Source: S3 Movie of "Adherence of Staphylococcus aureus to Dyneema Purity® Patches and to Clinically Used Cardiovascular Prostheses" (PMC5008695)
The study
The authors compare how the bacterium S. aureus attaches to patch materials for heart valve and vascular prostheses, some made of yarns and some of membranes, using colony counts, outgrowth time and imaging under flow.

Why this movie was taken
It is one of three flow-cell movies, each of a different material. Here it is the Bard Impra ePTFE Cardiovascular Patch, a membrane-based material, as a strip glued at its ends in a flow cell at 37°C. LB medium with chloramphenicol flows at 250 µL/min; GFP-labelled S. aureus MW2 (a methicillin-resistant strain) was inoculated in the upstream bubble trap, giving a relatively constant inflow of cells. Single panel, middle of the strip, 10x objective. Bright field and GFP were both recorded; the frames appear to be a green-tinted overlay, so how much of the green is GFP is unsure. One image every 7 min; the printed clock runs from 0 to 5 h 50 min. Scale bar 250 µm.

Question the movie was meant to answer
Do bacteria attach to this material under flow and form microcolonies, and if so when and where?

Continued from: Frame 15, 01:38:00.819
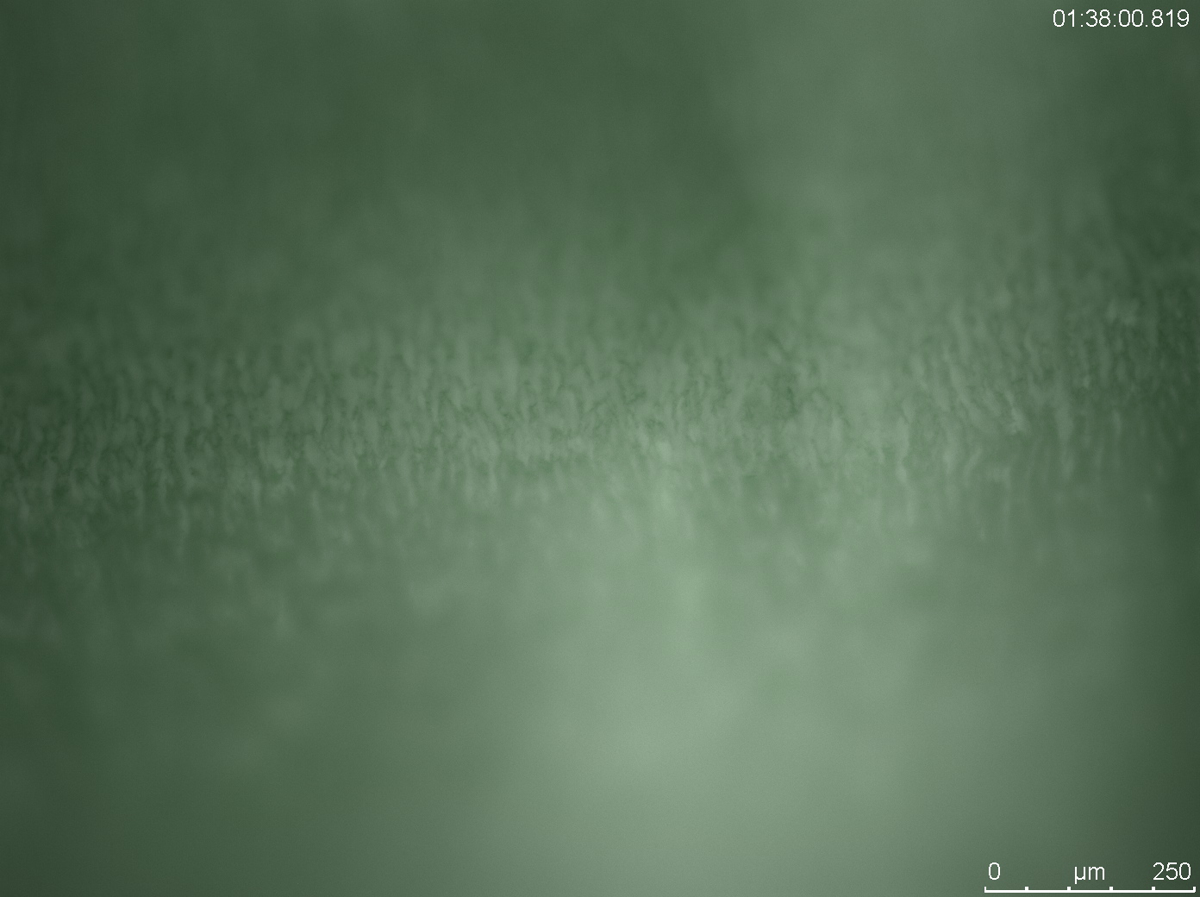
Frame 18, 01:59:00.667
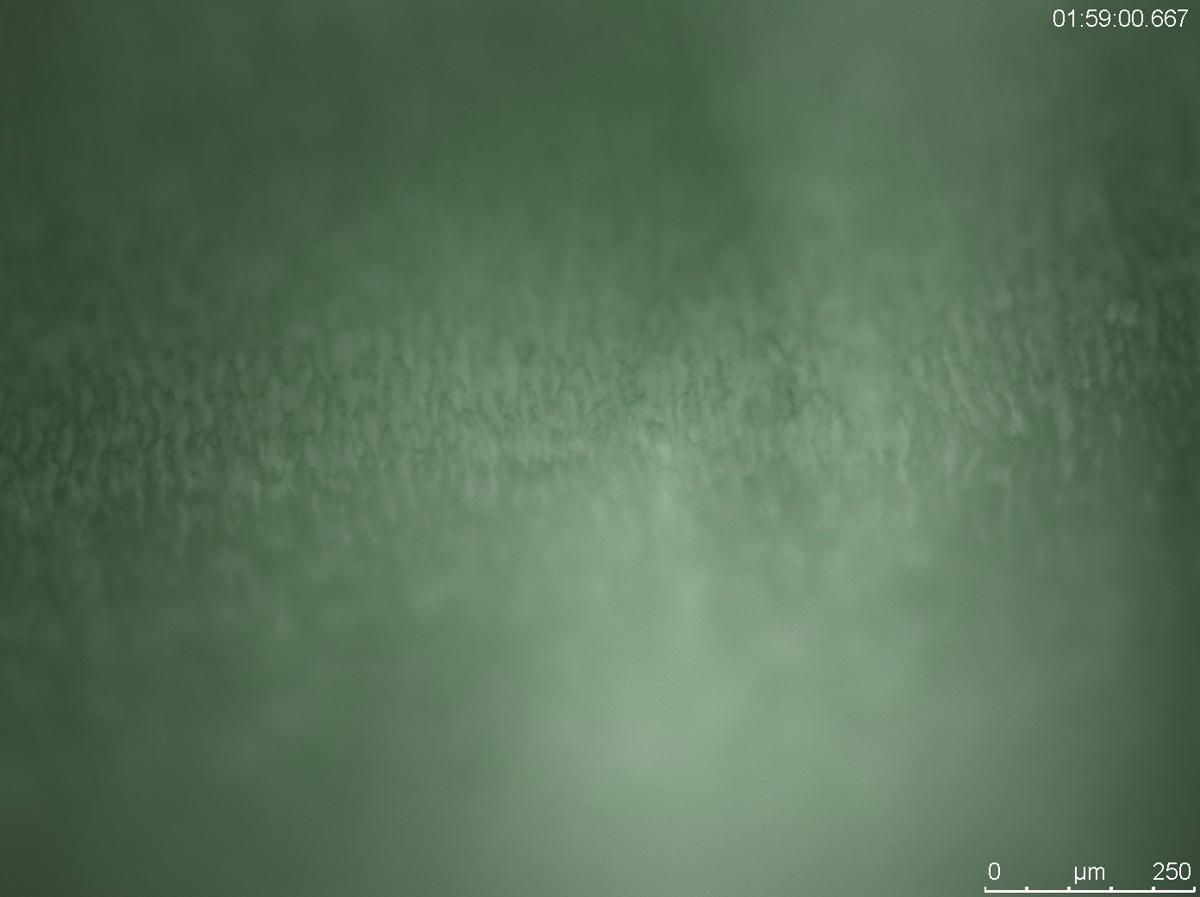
A GFP-bearing object is being carried past the ePTFE at about two hours: a straight line nearly 60 µm long lies just beside the sharp band in the latest frame, in the GFP signal alone, with no trace of it seven minutes earlier. It runs close to the direction of the fainter line seen at 91 minutes, so it is probably a cell or small clump smeared along the flow during the exposure. Inoculum is therefore very likely reaching this part of the strip.

The membrane itself still shows no microcolony, with no new point that stays and grows among the ridges. The faint tint in many gaps between ridges rises along with the whole field, and the gaps have not gained relative to the ridges. A general shift explains that better than cocci settling in many gaps within a quarter of a division.

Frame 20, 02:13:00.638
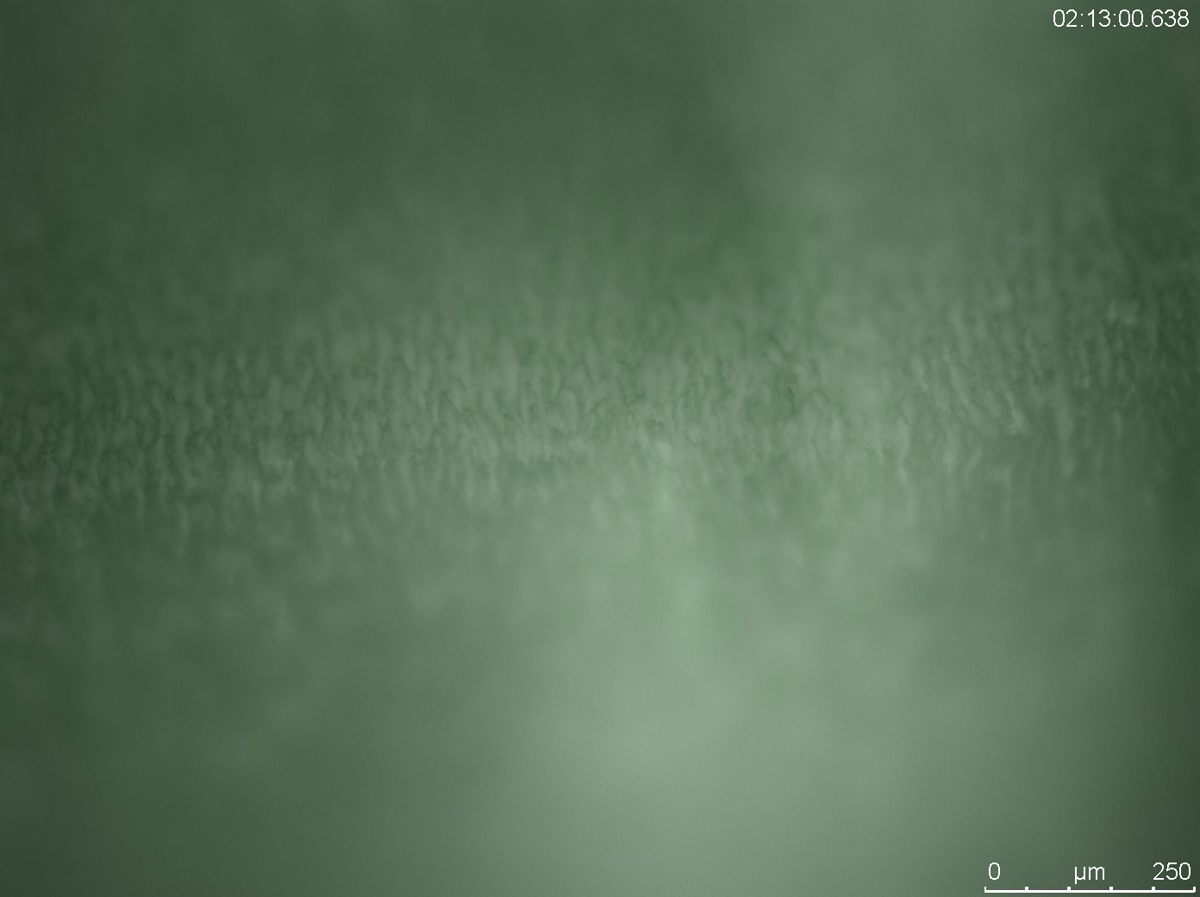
Several GFP-bearing cells or clumps are being swept over the ePTFE in this interval, and none is seen to stay. At 2 h 06 min at least three thin, nearly parallel lines, roughly 60–85 µm long, lie over the blurred membrane; they were not there at 1 h 59 min and are gone by 2 h 13 min. Their shared direction fits carriage by the flow, and their sharpness over out-of-focus membrane means they are in the liquid rather than on the surface.

The bacteria still form no visible microcolony, and no discrete point has appeared among the ridges. The tint over gaps, ridges and blurred membrane has fallen together by 2 h 13 min, whereas attached, dividing cocci should have gained roughly a third more cells and held their GFP at fixed sites. In the paper's yarn-patch movies, dozens of such fixed clusters are present by now.

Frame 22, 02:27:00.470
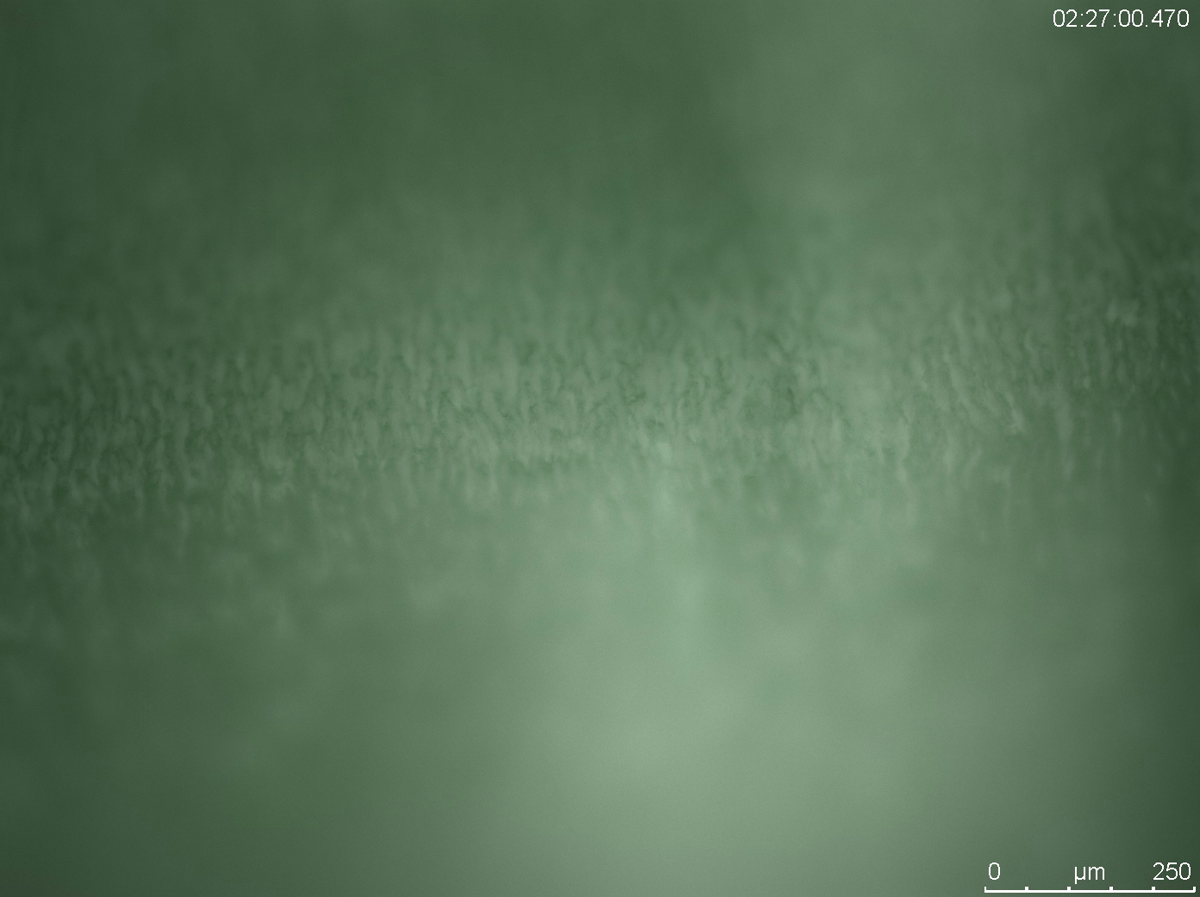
GFP-bearing cells or clumps keep passing the ePTFE without visibly settling: one clear thin line crosses the blurred membrane at 2 h 20 min and another at 2 h 27 min, each about 85 µm long and along much the same direction as before. Supply of bacteria therefore no longer looks like the missing step here; capture or retention does.

The bacteria still form no visible microcolony: the ridges and pits match those of 14 minutes earlier, and no discrete point has appeared and grown. A soft tint has returned over sharp and blurred membrane alike, as it has before, so it says little about attached cells.

Keeping daughters together under flow takes more than first contact with the plastic: in other MRSA strains, surface proteins and released DNA often bind daughters to one another (PMC4309206). If that cohesion is weak here, growth could go on with most daughters washed away.

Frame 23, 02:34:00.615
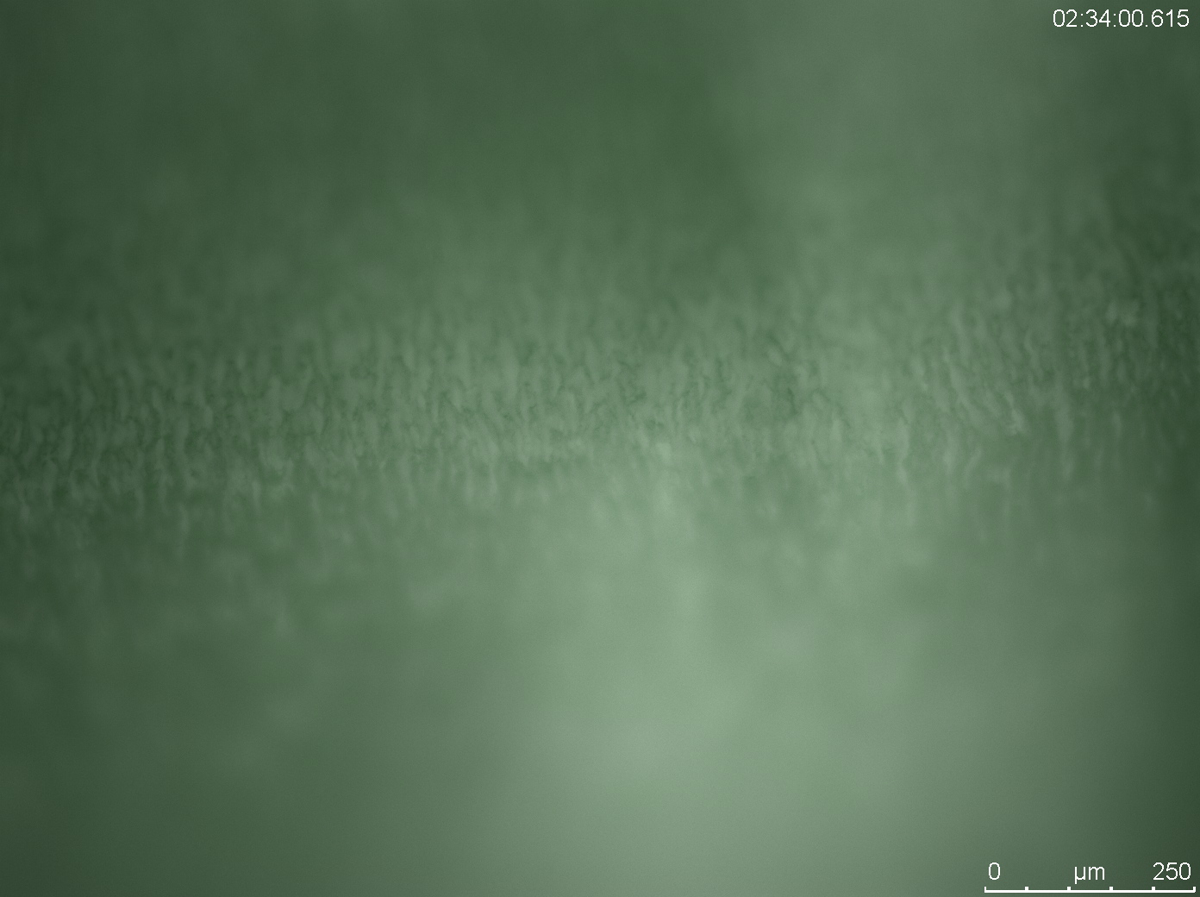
The bacteria still form no microcolony on the ePTFE at 2 h 34 min. Small tinted patches in the gaps near the middle of the sharp band look more distinct, but they do not mark a colonised niche: the tint has fallen over gaps, ridges and blurred membrane together, and the gaps have gained nothing relative to the ridges beside them. The patches stand out because the haze around them has weakened.

No clear line of a passing cell is seen over the blurred membrane in this frame, so encounters with the strip are probably intermittent. A founder from the start would probably be a packet of about 35 cells, small enough to sit in a gap where shear is likely lower. A few sheltered cocci therefore remain possible, but they should keep particular gaps marked and brightening, which has not happened.

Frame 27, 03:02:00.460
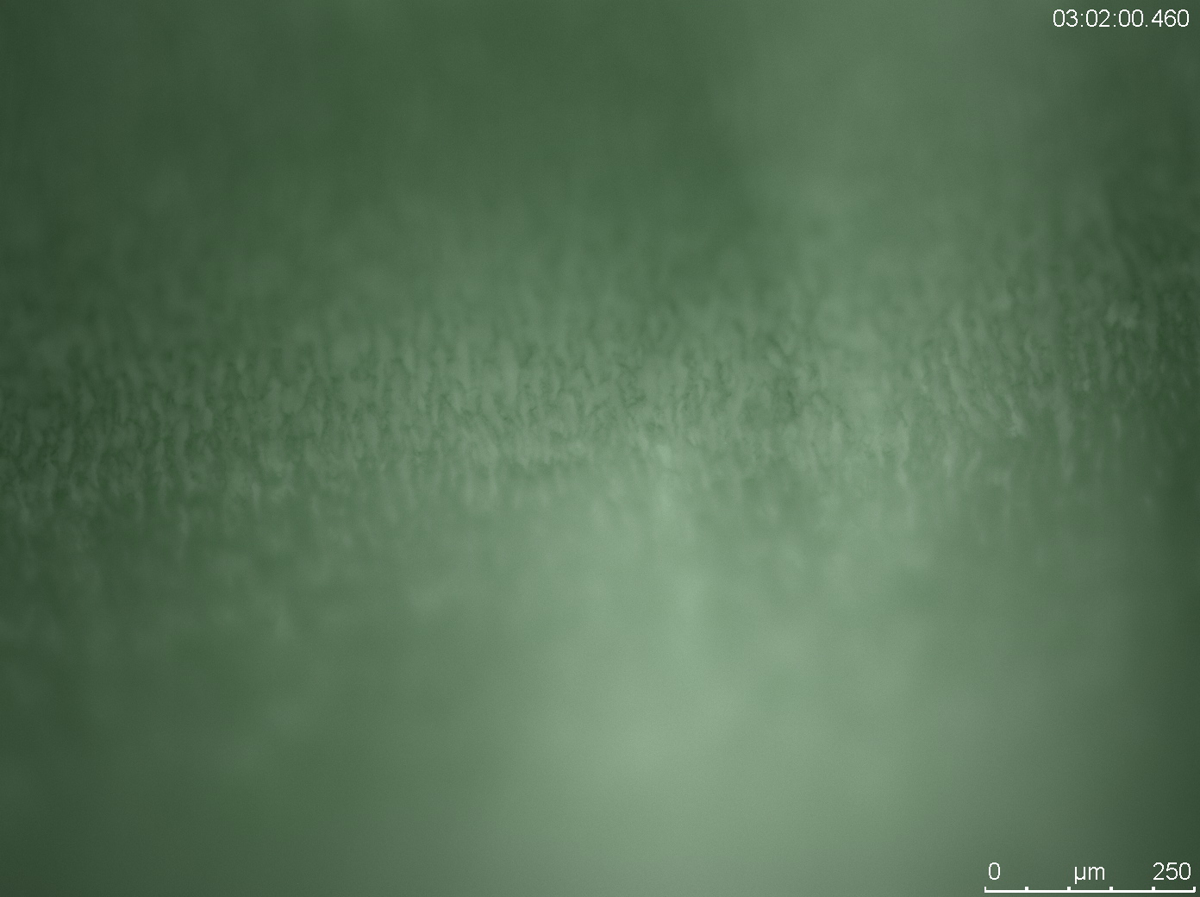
GFP-bearing cells or clumps are still carried over the ePTFE, with two faint lines along the flow over the blurred membrane at 2 h 55 min, yet none is seen to attach. By 3 h 02 min the lines are gone, and no discrete point has appeared among the ridges.

The soft tint that returned by 2 h 41 min has risen slowly over sharp and blurred membrane in near-equal measure. It is therefore not a local gain on the blurred membrane, as growth or landing there could give, and a field-wide drift in illumination or background is more likely. The gaps between ridges have gained nothing lasting relative to the ridges.

A founder from the start could now number about sixty cells, and a flat packet that size would be nearly a ridge wide. The absence is becoming informative: in the paper's yarn-patch movies more than a hundred GFP clusters stand out by this time.

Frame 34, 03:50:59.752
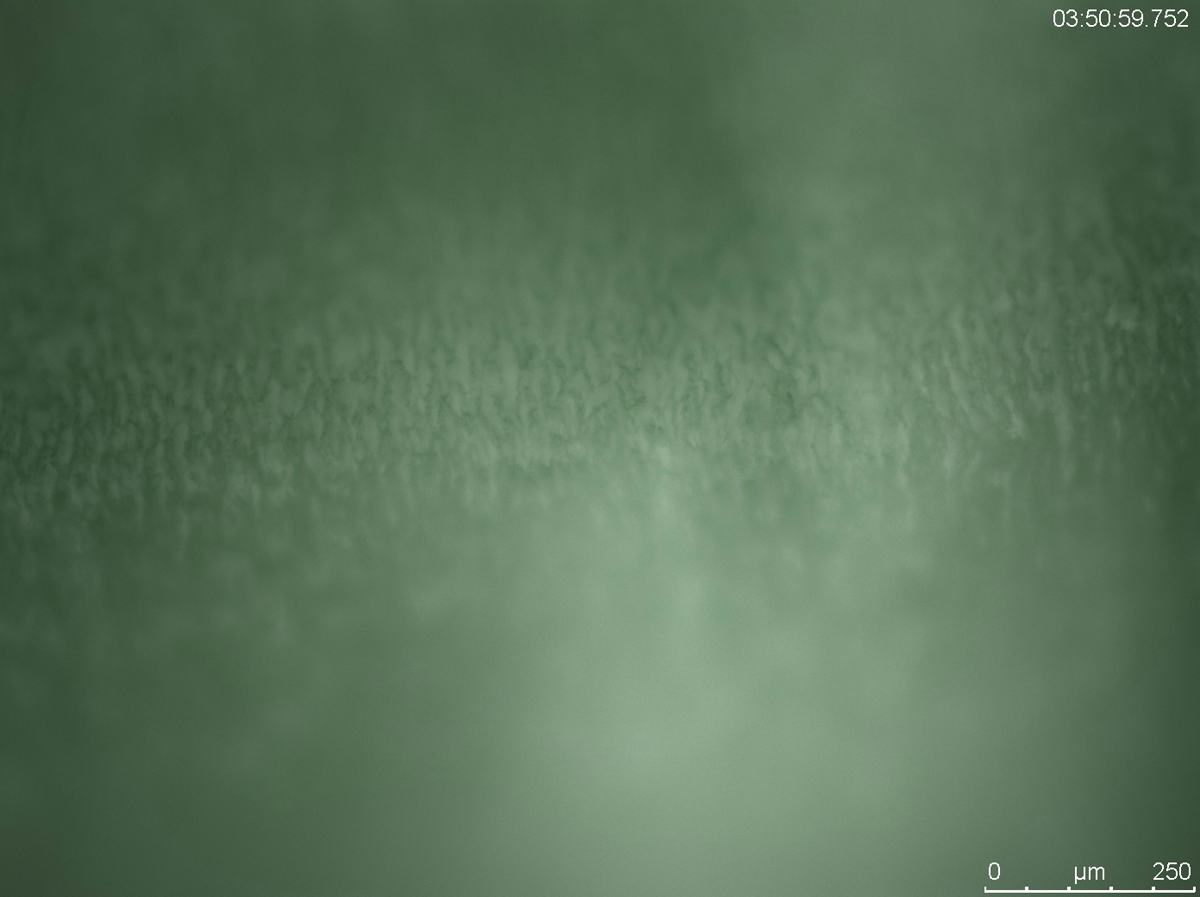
The bacteria still form no visible microcolony on the ePTFE at 3 h 51 min, and the tint over the blurred membrane fails the test of lasting growth. It weakened by 3 h 09 min, strengthened again around 3 h 30 min, and has now faded back toward faint traces in gaps in the middle of the sharp band. Attached cocci dividing every half hour would have roughly tripled over these 49 minutes and kept their stable GFP in place, so growth does not explain this cycle; illumination, colour balance or passing cells could.

A founder from the start could now number about 200 cells, and a flat packet of them would be wider than a ridge. The sharp band shows no such packet, which argues against early founders growing there unhindered with their daughters held together. Late arrival, slow growth, loss of daughters to the flow, or compact clusters hidden in the gaps could still leave attachment unseen.

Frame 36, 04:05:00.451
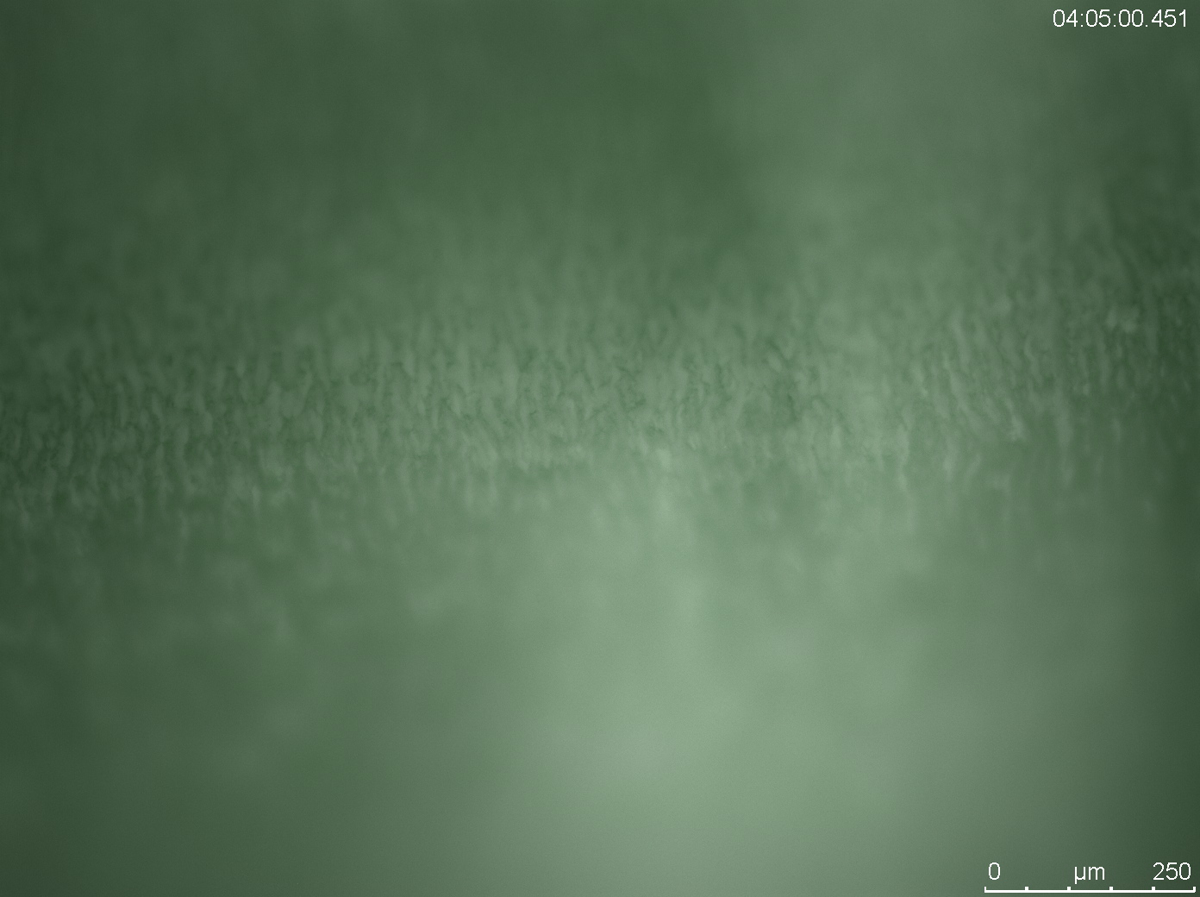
The bacteria still form no visible microcolony on the ePTFE at 4 h 05 min. The membrane's ridges and pits keep their pattern, and no discrete spot has appeared and grown among them. The tint in gaps near the middle of the sharp band strengthened a little by 3 h 58 min and then eased back, whereas attached cocci could have gained nearly 40% over these 14 minutes and kept their GFP.

A founder from the start could now number nearly 300 cells. Even packed into a ball, they would make a cluster about 8 µm across, close to a ridge's width, so hiding in the gaps is becoming a weaker explanation for early, unhindered growth in the sharp band. Cells that arrived late, or whose daughters are mostly carried off, could still be present unseen, and the blurred membrane remains untested.

